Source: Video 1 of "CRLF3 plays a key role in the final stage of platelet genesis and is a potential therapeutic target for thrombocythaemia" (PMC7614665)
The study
The authors compare mice lacking Crlf3 with wild-type controls, looking at blood counts, megakaryocytes (the bone marrow cells that make platelets) and platelets, to find out whether and at what step the gene matters for making platelets.

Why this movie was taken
It is the control movie, from an anaesthetised wild-type mouse; Video 2 is the matching Crlf3 knockout. The genotype comes from the caption and is not printed in the frames. The bone marrow is imaged through the exposed fronto-parietal skull by two-photon intravital microscopy. Red: injected tetramethylrhodamine dextran and anti-CD105 antibody, together labelling the bone vasculature. Green: injected anti-GPIX antibody, labelling both platelets and megakaryocytes. Orange spots are not explained. One panel, one image every 5 s, 161 frames; the printed clock (min:s) runs from 14:20 to 27:40, about 13 min. Scale bar 50 µm.

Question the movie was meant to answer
In a normal mouse, what do the megakaryocytes do over these minutes, in shape and position, in relation to the marrow vessels?

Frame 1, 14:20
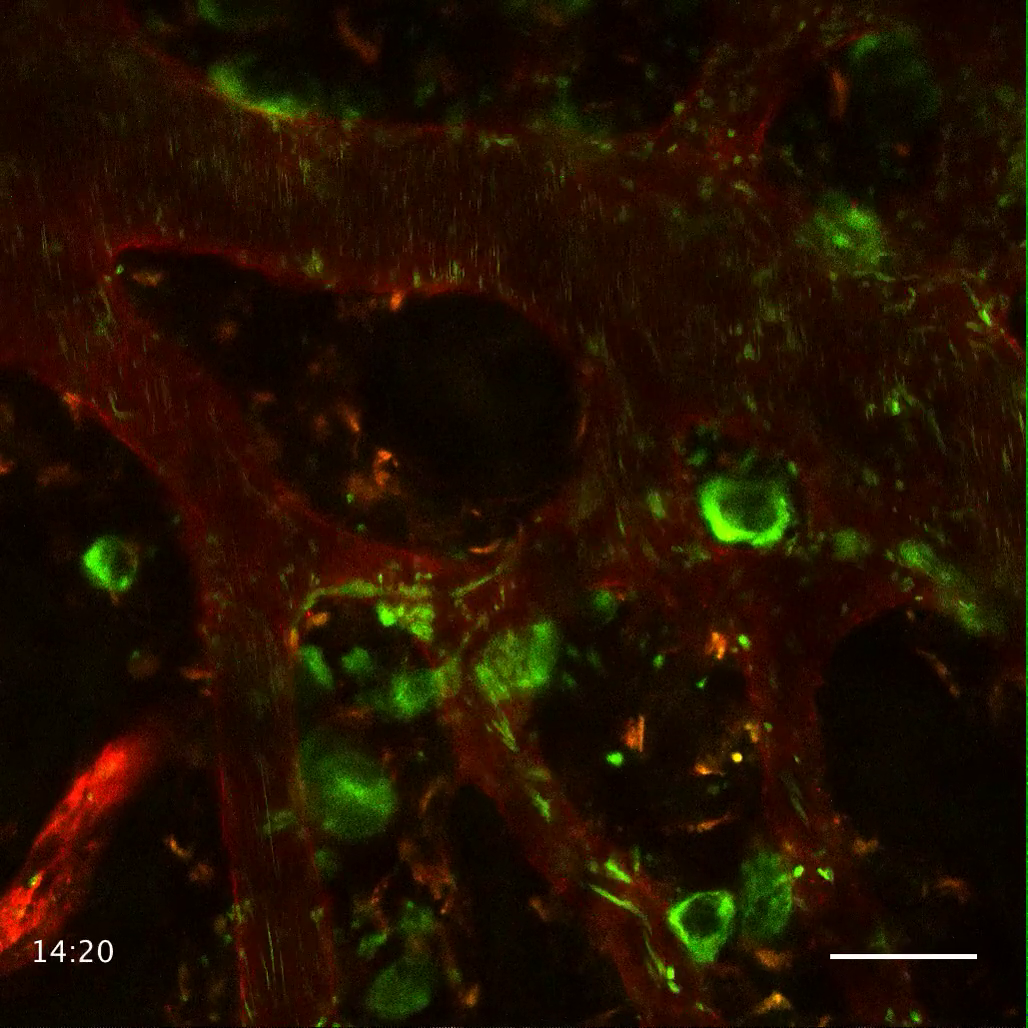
Megakaryocytes in the marrow of this living wild-type mouse lie among sinusoids, the wide, thin-walled vessels that receive their platelets. In earlier work, mature megakaryocytes settle against the sinusoid wall and push proplatelets, microtubule-driven extensions of cytoplasm, through the endothelium, where flow helps break them into platelets; release of larger fragments and whole-cell rupture have also been described. The movie tests how often and how fast such changes occur in a normal animal, as the baseline for the Crlf3 knockout.

Here the sinusoids form a branching, perfused network around unlabelled marrow islands, and short GPIX-positive streaks in the lumens are probably platelets smeared by flow during the scan. Anti-GPIX outlines several megakaryocytes as rounded cells about 20–30 µm across, their rims brighter than their interiors, as expected for a surface antibody. Most lie against or beside a vessel, including one that overlaps the broad sinusoid; one smaller round cell sits deeper in an island. Longer GPIX-positive strands lie along the narrower branches near megakaryocytes. They could be proplatelets, shed fragments or platelets in transit, and one optical section cannot show whether they connect to a cell. Persistence and attachment over time should separate these.

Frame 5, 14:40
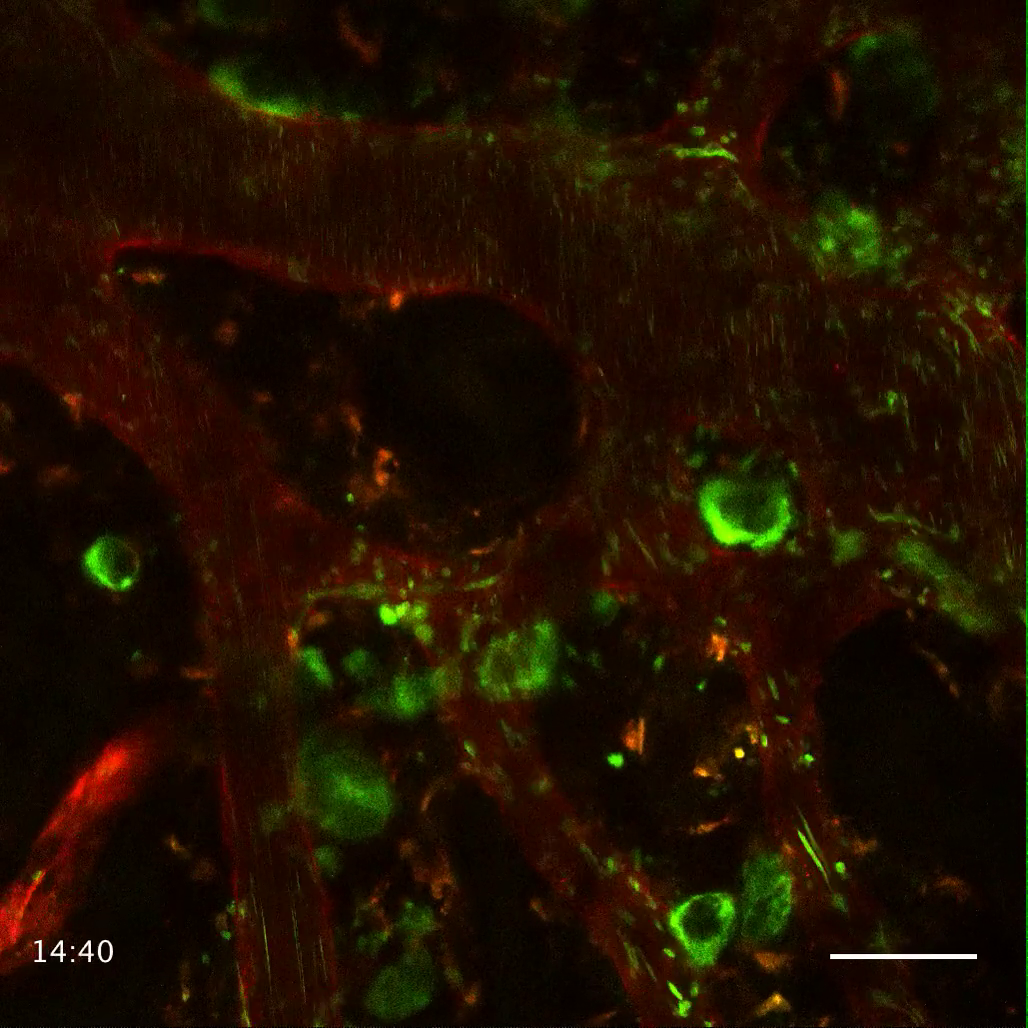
Over these 20 s the megakaryocytes stay put while the blood beside them keeps moving. Each large GPIX-positive cell keeps its outline and its place against the sinusoid, including the bright-rimmed one overlapping the broad vessel, so none visibly ruptures or sheds a large piece.

Time now sorts the strands left open earlier. Most of the bright streaks in the narrower branches are replaced within 5 s, so they are probably platelets or small fragments in transit. The curved strand bordering the small island at the sinusoid junction stays in every frame, as does the cluster just beneath it. Something anchors them, perhaps a megakaryocyte process along the wall or adherent platelets.

A small GPIX-positive tuft also holds its position within the neighbouring sinusoid, beside a large megakaryocyte, while its outline shifts and its signal varies. It could be a tethered protrusion swaying in flow or a platelet clump on the wall; no connection to the cell is resolved.

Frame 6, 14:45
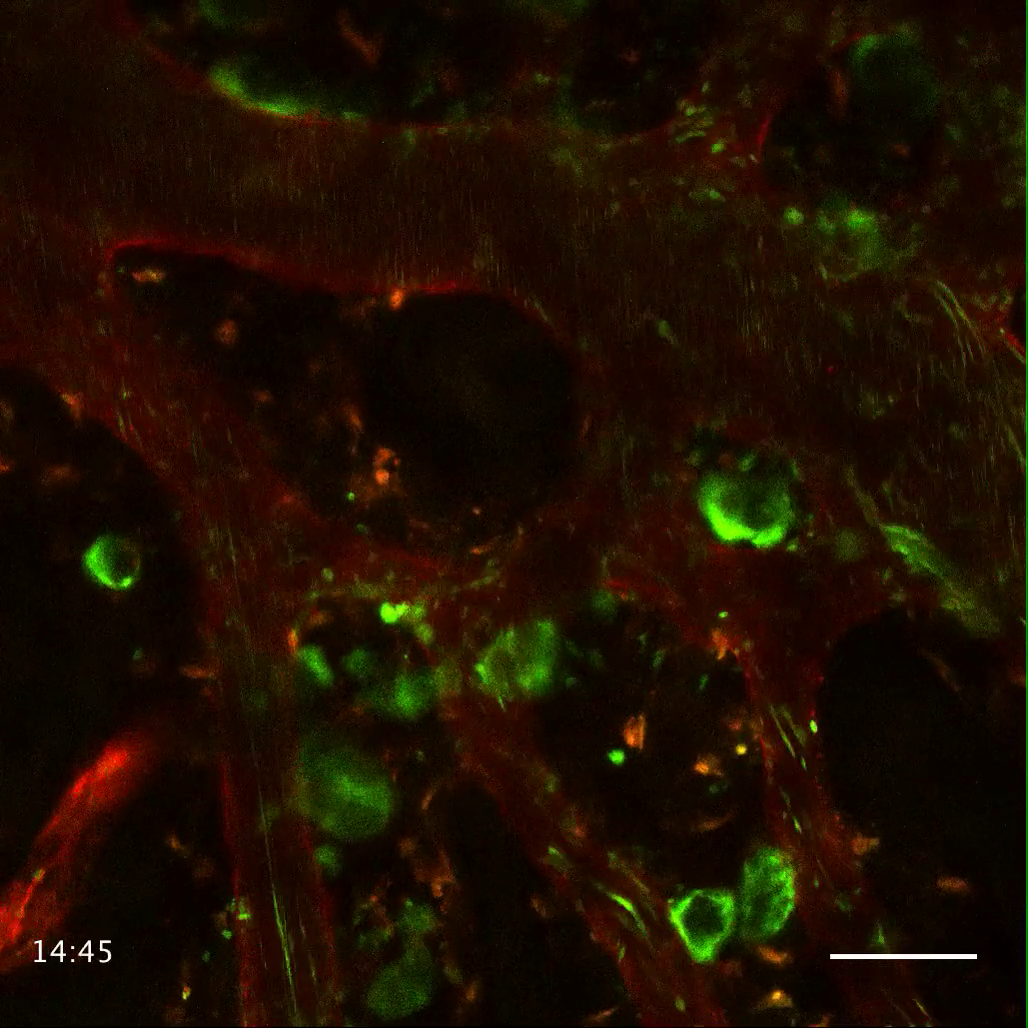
The megakaryocytes remain anchored while blood continues to carry GPIX-positive material past them. The bright-rimmed cell at the broad sinusoid and the touching pair lower down keep their positions and outlines. The imaged plane has moved slightly in this step: the stationary oval beside the bright-rimmed cell loses about 40% of its signal while the oval member of the touching pair looks brighter and more patchy, so that surface change is not remodelling.

The same shift dims the curved strand at the sinusoid junction. It can still be followed along its arc above the small island, with the bright cluster beneath it in place, so it has not detached.

In the narrow branches, the paired streaks beside the oval cell have disappeared and others appear elsewhere, which fits platelets or small fragments in transit. By contrast, the elongated GPIX-positive body rising from the right-hand island's margin persists with a sharper upper end. It is too wide and too steady for flowing platelets, and is probably a thick megakaryocyte protrusion reaching into the sinusoid.

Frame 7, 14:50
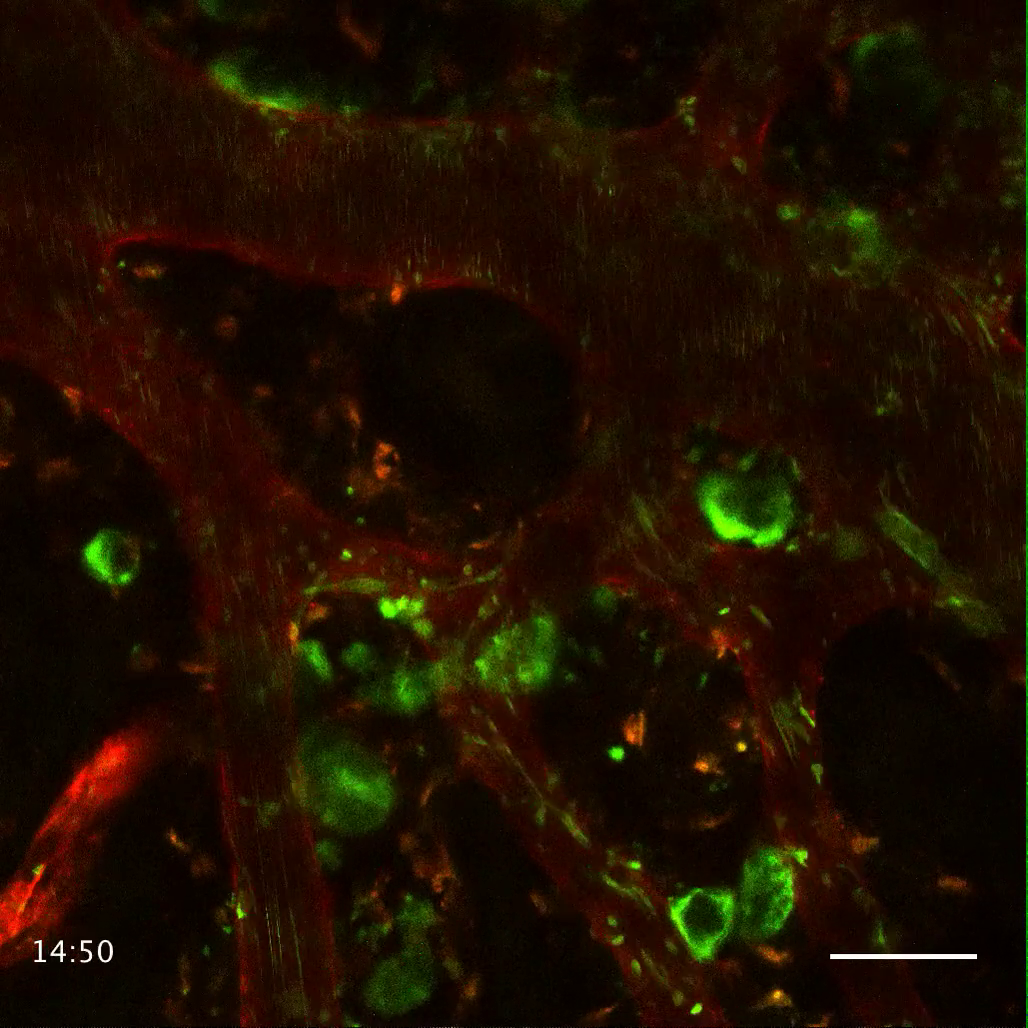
The curved strand at the sinusoid junction keeps the same arc around the small island's margin and is a little brighter again, while the cluster beneath it has stayed put. Its dimming 5 s ago came with a small change of focal depth that also dimmed stationary structures elsewhere, so nothing shows that the strand swung or left. Something holds it along the wall, perhaps a megakaryocyte process or a string of adherent platelets; no link to a megakaryocyte body is resolved.

The megakaryocytes themselves keep their places and outlines, and so does the broad protrusion at the right-hand island. A small bright GPIX-positive piece now sits at the vessel-facing upper edge of the oval cell in the touching pair. It could be a budding protrusion or simply a passing platelet, and only persistence would favour the former. In the oblique branch beside that pair, the streaks have again been replaced by a different set of short pieces, consistent with platelets or small fragments in transit.

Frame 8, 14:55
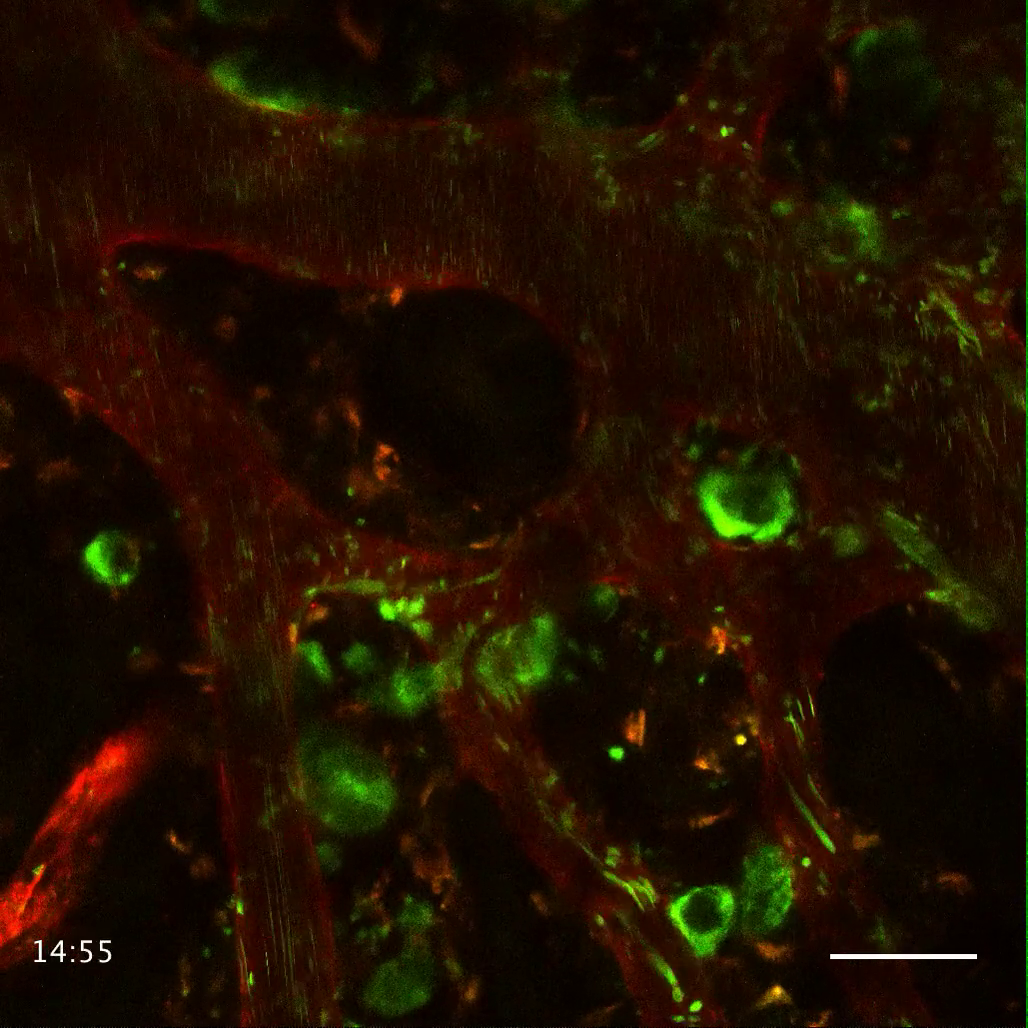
The megakaryocytes remain seated and keep their outlines, while the GPIX-positive material in the branches beside them is again rearranged. The bright piece on the oval cell's vessel-facing edge is gone, and a small rounded spot now lies a few micrometres away in the lumen. This weakens the budding idea. A passing platelet is simplest, although release of a small fragment cannot be excluded, and the cell's dimmer surface is within the variation already seen.

In the branch next to that cell, a smooth strand nearly 30 µm long has appeared within 5 s. It could be a proplatelet-like fragment in transit, but a platelet stretched by flow during the scan would look similar, and it has no visible link to a megakaryocyte. A forked bundle also lies beside the touching pair, where shorter pieces lay before, so material may be slowing or catching there.

The curved junction strand persists along its arc, modestly favouring a tether.

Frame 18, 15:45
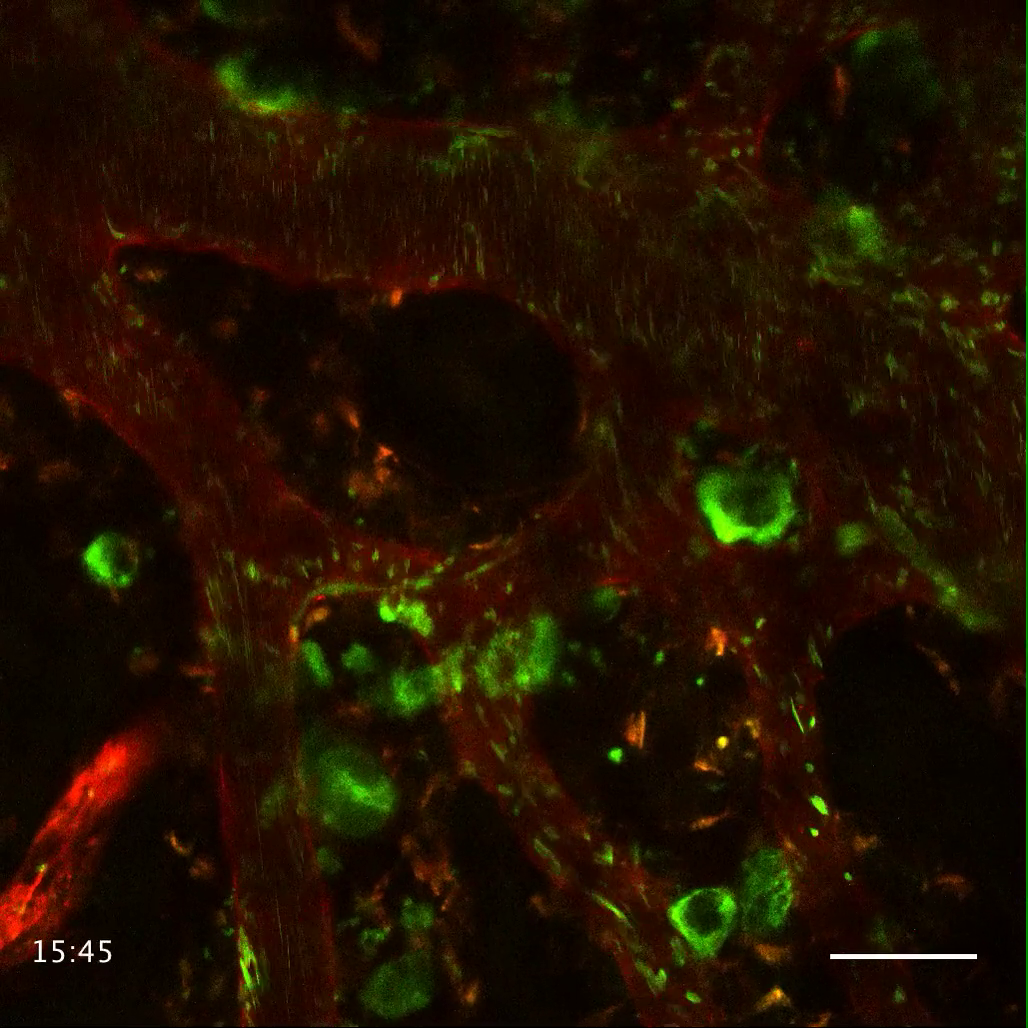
The megakaryocytes hold their places and broad outlines for another 50 s, with no visible rupture or loss of a large piece, while the blood beside them turns over many times. The most persistent GPIX-positive extension is at the right-hand island: a smooth shaft roughly 10 µm wide stays joined to the hazy patch on the island's margin and now reaches about 50 µm from the patch's base, slightly further than at the start. In other mouse marrow most megakaryocytes enter sinusoids as protrusions thicker than 3 µm rather than as fine proplatelets (PMC6211653), and this one fits that class. The patch is probably the edge of a megakaryocyte lying mostly outside the plane.

In the branch next to the touching pair, the forked bundle is replaced by separate short pieces within 10 s and the pattern keeps changing, so transit is simpler than catching. The nearly 30 µm strand in the other branch has gone too.

The curved junction strand still follows its arc, with its cluster in place. Inside the island, one small bright body creeps about 6 µm while the GPIX-positive spot nearby stays still, so this is not tissue drift. It may lie within a migrating marrow cell, whose identity is unknown.

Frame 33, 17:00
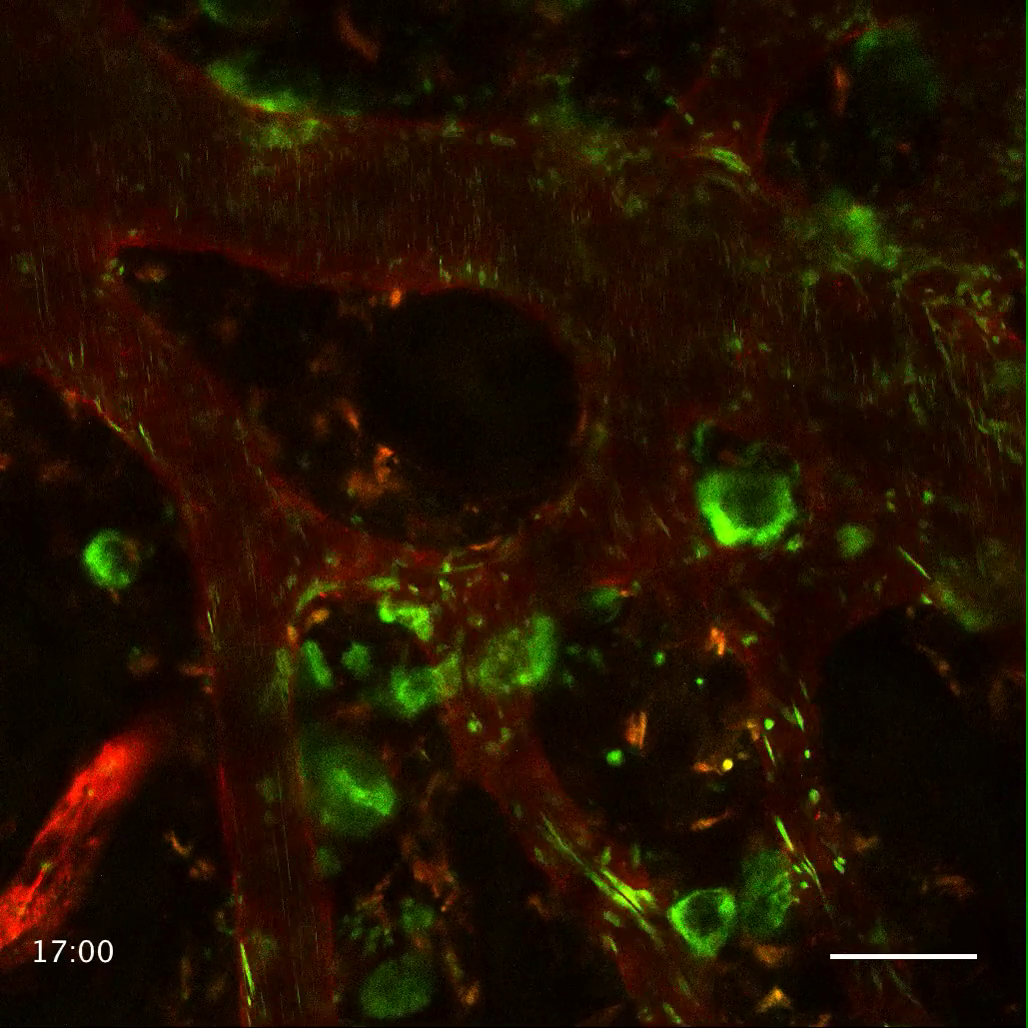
The thick protrusion at the right-hand island pulls away from its base, the clearest sign so far of a megakaryocyte delivering material to the blood. It is still joined to the hazy patch at 15:50, thin and dim at 15:55, and by 16:00 a body about 35 µm long lies apart from the patch, already shifted toward the bright-rimmed megakaryocyte. By 16:10 it lies above that cell, having moved about 60 µm in 10 s, and at 16:20–16:35 a bulb with a tapering tail pointing back along its path sits still roughly 145 µm from the patch. Release is the simplest reading, although the pause could mean that it snagged on the wall or that a thin, unresolved thread still tethers it. It fades and reappears at the central island's shoulder by 16:50. The patch itself remains, so whatever cell it belongs to was not consumed.

The other megakaryocytes stay seated without rupture. In the branch beside the touching pair, bundles of streaks appear at 16:10 and again at 17:00, as uneven arrival or intermittent slowing would produce. The junction strand survives mainly as its left arc while its cluster persists. The creeping body in the island moves most in the first 15 s, then nearly stops.

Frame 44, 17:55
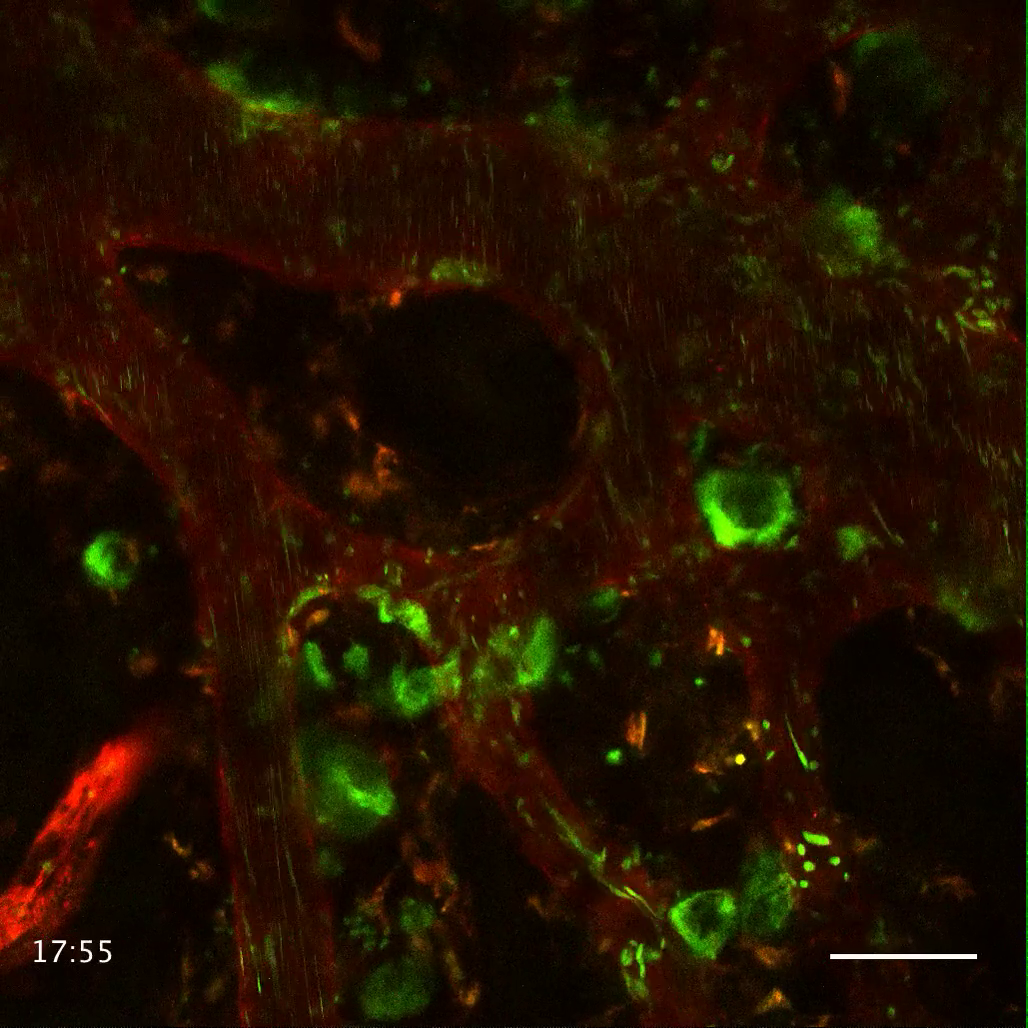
The megakaryocytes stay anchored while the blood beside them delivers uneven bursts of platelets and larger pieces. In the branch beside the touching pair, the 17:00 bundle is gone by 17:10, short bodies and streaks follow, and a long strand lies at the same site by 17:55. This recurrence at one place fits a shared flow path; a source cell still cannot be seen. Nearby GPIX-positive bodies at 17:55 are rounded or looped rather than streaked, so flow there has probably slowed. Several measure about 5–10 µm, larger than typical mouse platelets, and may be preplatelets or small fragments.

The patchy megakaryocyte spanning the junction dims on its vessel side while its far rim persists. Flow or a focal shift could explain this, so it is not clear shedding.

Pale bodies appear along the central island's sinusoid margin, and one about 20 µm long stays there from 17:45 to 17:55, perhaps a fragment or clustered platelets. The creeping marrow body resumes after about 17:30, advancing about 4 µm, supporting stop-and-go migration.

